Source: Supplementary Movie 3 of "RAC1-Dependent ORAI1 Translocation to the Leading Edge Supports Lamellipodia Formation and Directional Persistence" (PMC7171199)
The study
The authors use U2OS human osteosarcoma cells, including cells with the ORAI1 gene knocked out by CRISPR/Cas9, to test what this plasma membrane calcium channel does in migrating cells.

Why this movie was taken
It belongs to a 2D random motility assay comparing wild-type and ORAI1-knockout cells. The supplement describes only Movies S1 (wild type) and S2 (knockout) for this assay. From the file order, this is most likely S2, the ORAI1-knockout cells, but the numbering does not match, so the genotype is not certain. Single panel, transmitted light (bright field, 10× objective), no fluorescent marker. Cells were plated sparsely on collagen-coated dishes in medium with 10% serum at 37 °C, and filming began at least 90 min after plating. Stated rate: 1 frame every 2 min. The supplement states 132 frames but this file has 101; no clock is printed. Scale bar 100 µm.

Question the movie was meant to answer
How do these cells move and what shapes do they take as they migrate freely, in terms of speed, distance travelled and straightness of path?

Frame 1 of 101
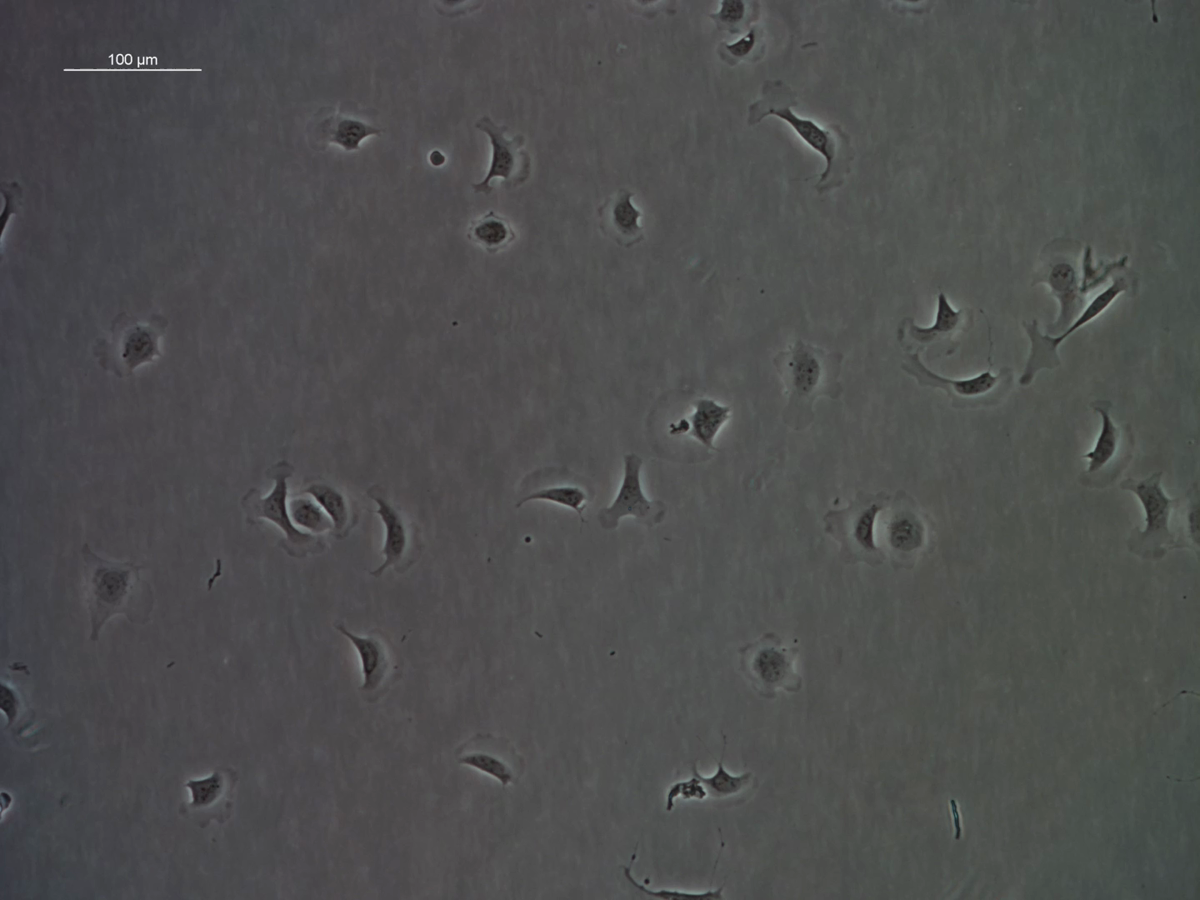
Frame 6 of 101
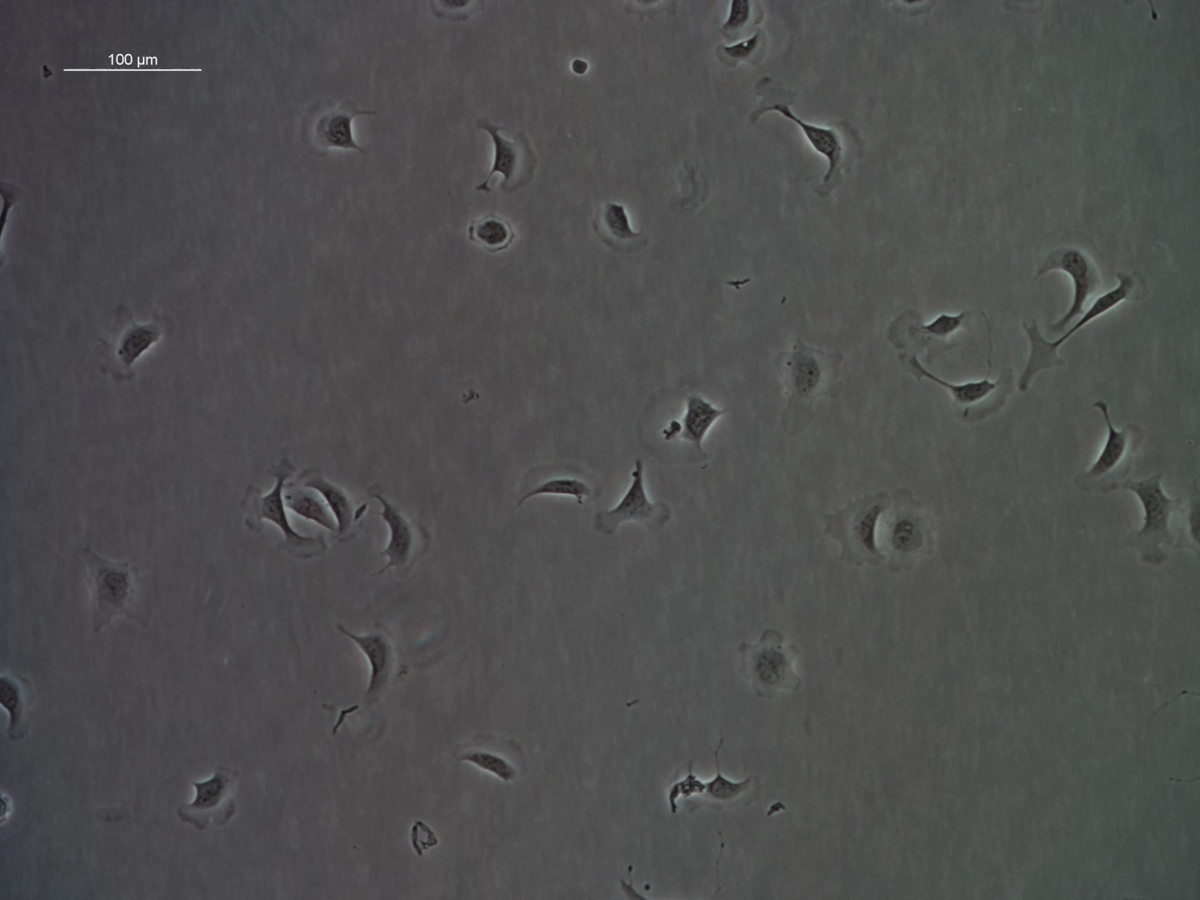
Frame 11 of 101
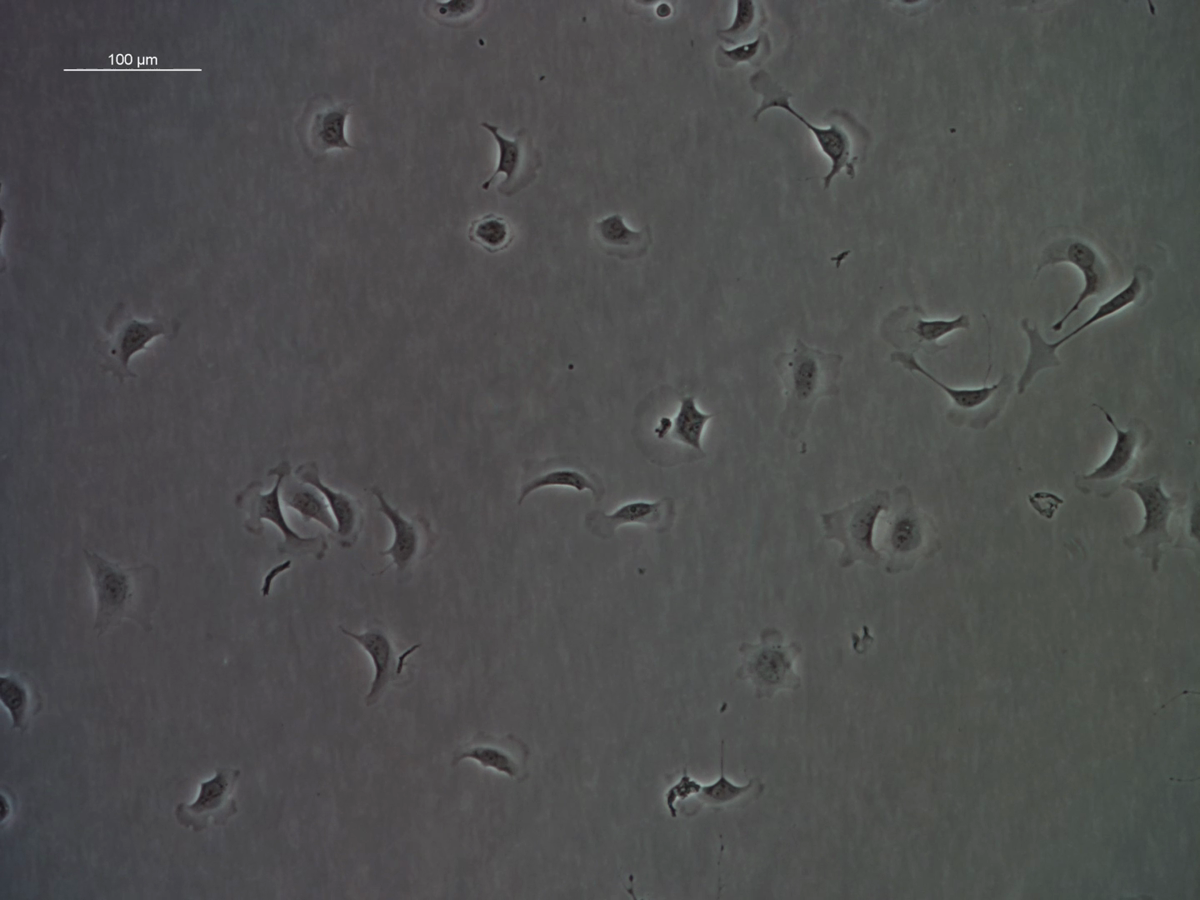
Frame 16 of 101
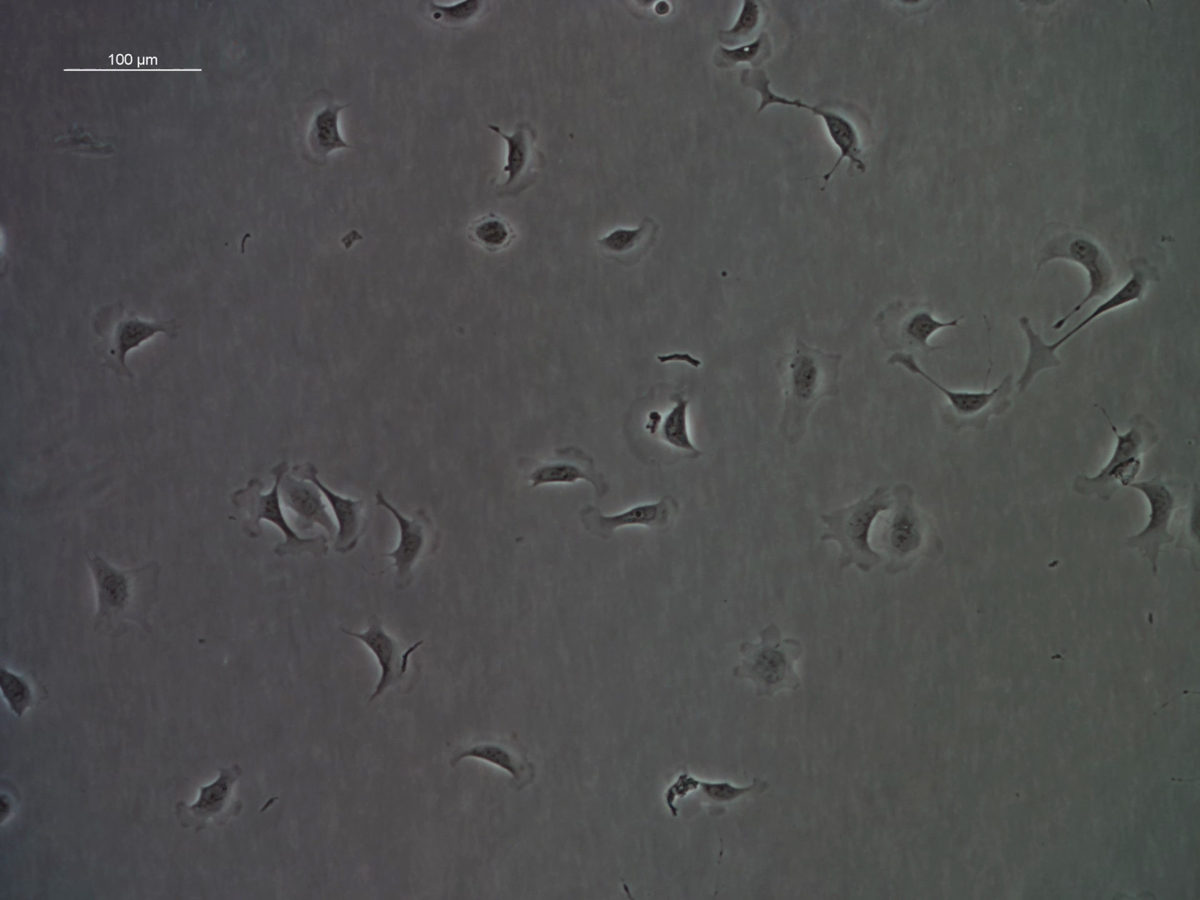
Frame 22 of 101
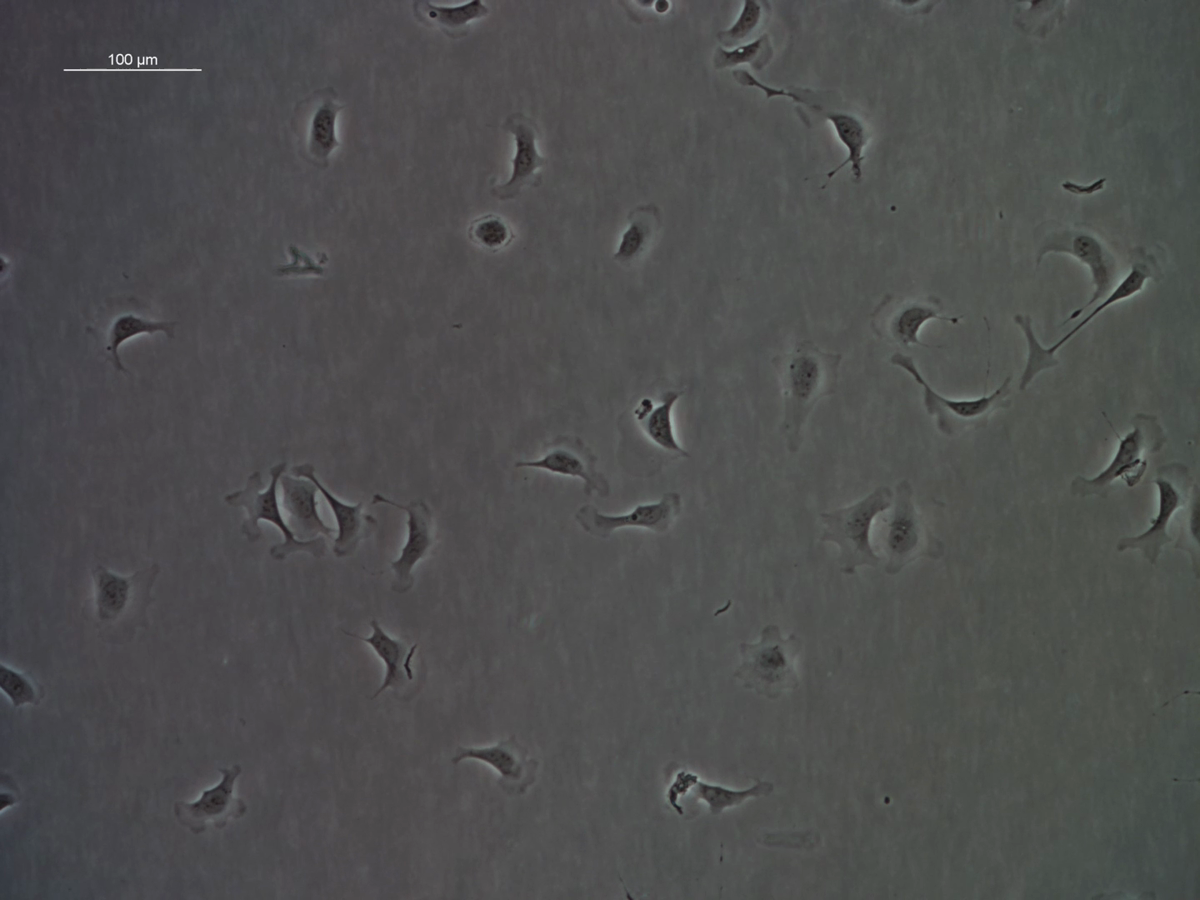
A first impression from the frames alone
A long-held foot, apparently without a nucleus, becomes protrusive and the body later moves toward it. Seen: the foot stays attached for about 180 min on a thin neck. From about frame 60 lamella grows from the foot along the neck. By frame 74 the neck is broadly filled, the body moves toward the foot at frames 74-88, and the foot collapses only at frames 91-95. The usual expectation is that a trailing foot is passive and is eventually released. Inference: the foot kept enough actin, Rac activity and adhesion to act as a second front, and long adhesion life gave it time to do so. If these are ORAI1-knockout cells, weak calcium-dependent adhesion disassembly could prolong this state, but the genotype is uncertain. A wild-type cell might do the same.

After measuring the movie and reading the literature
A stretched cell's nucleus-free foot crawls back homeward
In one migrating bone-cancer cell, a broad foot with no visible nucleus, joined by a thin thread, grew a crawling edge that advanced along the thread to the main cell body, which then moved back toward it; a crawling nucleus-free piece is also seen in the normal-cell movie, so this needs no loss of the ORAI1 channel.

What is not tested comes first: there is no marker for actin, Rac or adhesion, no neck cutting, and no comparison of rates between genotypes. The full sequence is seen in 1 of 7 tethered feet examined, chosen by eye in two movies.

A cell at the upper right is stretched into a nucleated body and a broad flat foot, joined by a neck 1-3 um wide. The foot shows no nucleus in any frame viewed and holds its place for about 180 min. The first reader's sequence is right, but it starts earlier. Lamella appears at the foot-neck junction at frames 44-46 and its tip moves along the neck at about 0.93 um/min. Bare neck lies ahead of the tip until about frame 71, so it does not come from the body. After contact at frames 73-75 the body closes from 102 to 72 um from the foot, and the foot lets go at frames 91-96. Just before onset a bead left the neck and the neck snapped straight, a possible trigger seen once.

Some measurements do not favour an actively growing front. Foot area did not rise during the advance, and the body had already come about 9 um closer before contact. In another foot of this movie the neck filled from mid-neck or the body side, and a beaded tail beside it stayed passive.

Loss of ORAI1 is not needed for a nucleus-free foot to protrude. In Movie 1 a crescent lamella is drawn away from its nucleus and then crawls on its tether until frame 134. That movie is wild type: the paper's Fig. S4 wild-type panel is the same field. Of four feet examined there, one is clearly active, one probably, two passive. Whether ORAI1 changes how long feet last was not measured.

The best explanation is a semi-autonomous nucleus-free front in an over-stretched, multipolar cell. 'A tail turned into a front' is too strong, because the foot had small ruffling tips at frames 1-27 and formed before filming. Whether its lamella pulled the body cannot be decided in bright field.

The paper's text, Figs 1 and 7 and Fig. S4 do not describe this. The nearest paper opened reports dendritic cells rupturing into migratory cytoplasts. What is left as new is one tethered piece crawling back along its own neck, followed by the body's return: a new case of a known kind.

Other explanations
1. Separate small cell: about 3%. No nucleus or nucleoli seen; foot absorbed into the body's process at frames 94-101.
2. Lamella from the body side: about 3% for frames 45-71, because bare neck lies between tip and body. After about frame 74 the two sides cannot be separated. In the other foot of this movie body-side or mid-neck filling is the likelier reading.
3. Passive cytoplasm bulge from a contracting foot: about 18%. For: foot narrows, area does not rise. Against: flat ragged edge, steady advance, side ruffles, far end still attached.
4. Neck release by the bead as trigger through tension: 30% as a contributor; n=1, no force measured.
5. ORAI1 loss prolonging the anchor: under 10%; wild-type cells show an active tethered piece, and lifetimes were not compared.
6. Body returns because its own outer front failed or because of the neighbour, not the foot front: about 35%, compatible with the foot being active; outer lamella narrows at frames 72-84, and some approach precedes contact.

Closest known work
Nearest opened: PMC7265309 (passages; Kopf 2020). Dendritic cells lacking microtubules or Lfc fail to retract competing protrusions and rupture into motile pieces / migratory cytoplasts. Same: competing protrusions, motile nucleus-free pieces. Differs: leukocytes in gels and channels, perturbed, pieces separate. Left as new: a still-tethered piece crawling back along its own neck, followed by body return, in 1 cell.
PMC12341899 (passages): enucleated amoebae migrate, and it cites enucleated fibroblasts and endothelial cells polarising and migrating on 2D. Differs: surgical enucleation, no tether.
PMC4900667 (passages): membrane tension limits secondary fronts in neutrophils; bears only on the neck-release idea.
PMC7930189 (passages): nothing relevant found.
Not opened, abstracts only: PMC4805541, PMC5741660 (actin waves run from soma to neurite tip, opposite direction), PMC6168249 (actin blobs move both ways at about 1 um/min); PMC7159923 (STIM1/ORAI1 calcium entry and adhesion disassembly).

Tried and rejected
Separate cell and body-side lamella before about frame 72: rejected. Onset at frame 60: corrected to 44-46. ORAI1 requirement: undercut by a wild-type case, genotype checked against Fig. S4. Search for repeats in the main movie: lower-left cluster foot has an uncertain, probably mid-neck or body-side, filling, and a neighbouring beaded tail stays passive until lamella from its body reaches it. Fixed-line kymograph lost the bowed neck at frames 42-58; path tracing failed in frames 1-30, so those widths are not used.

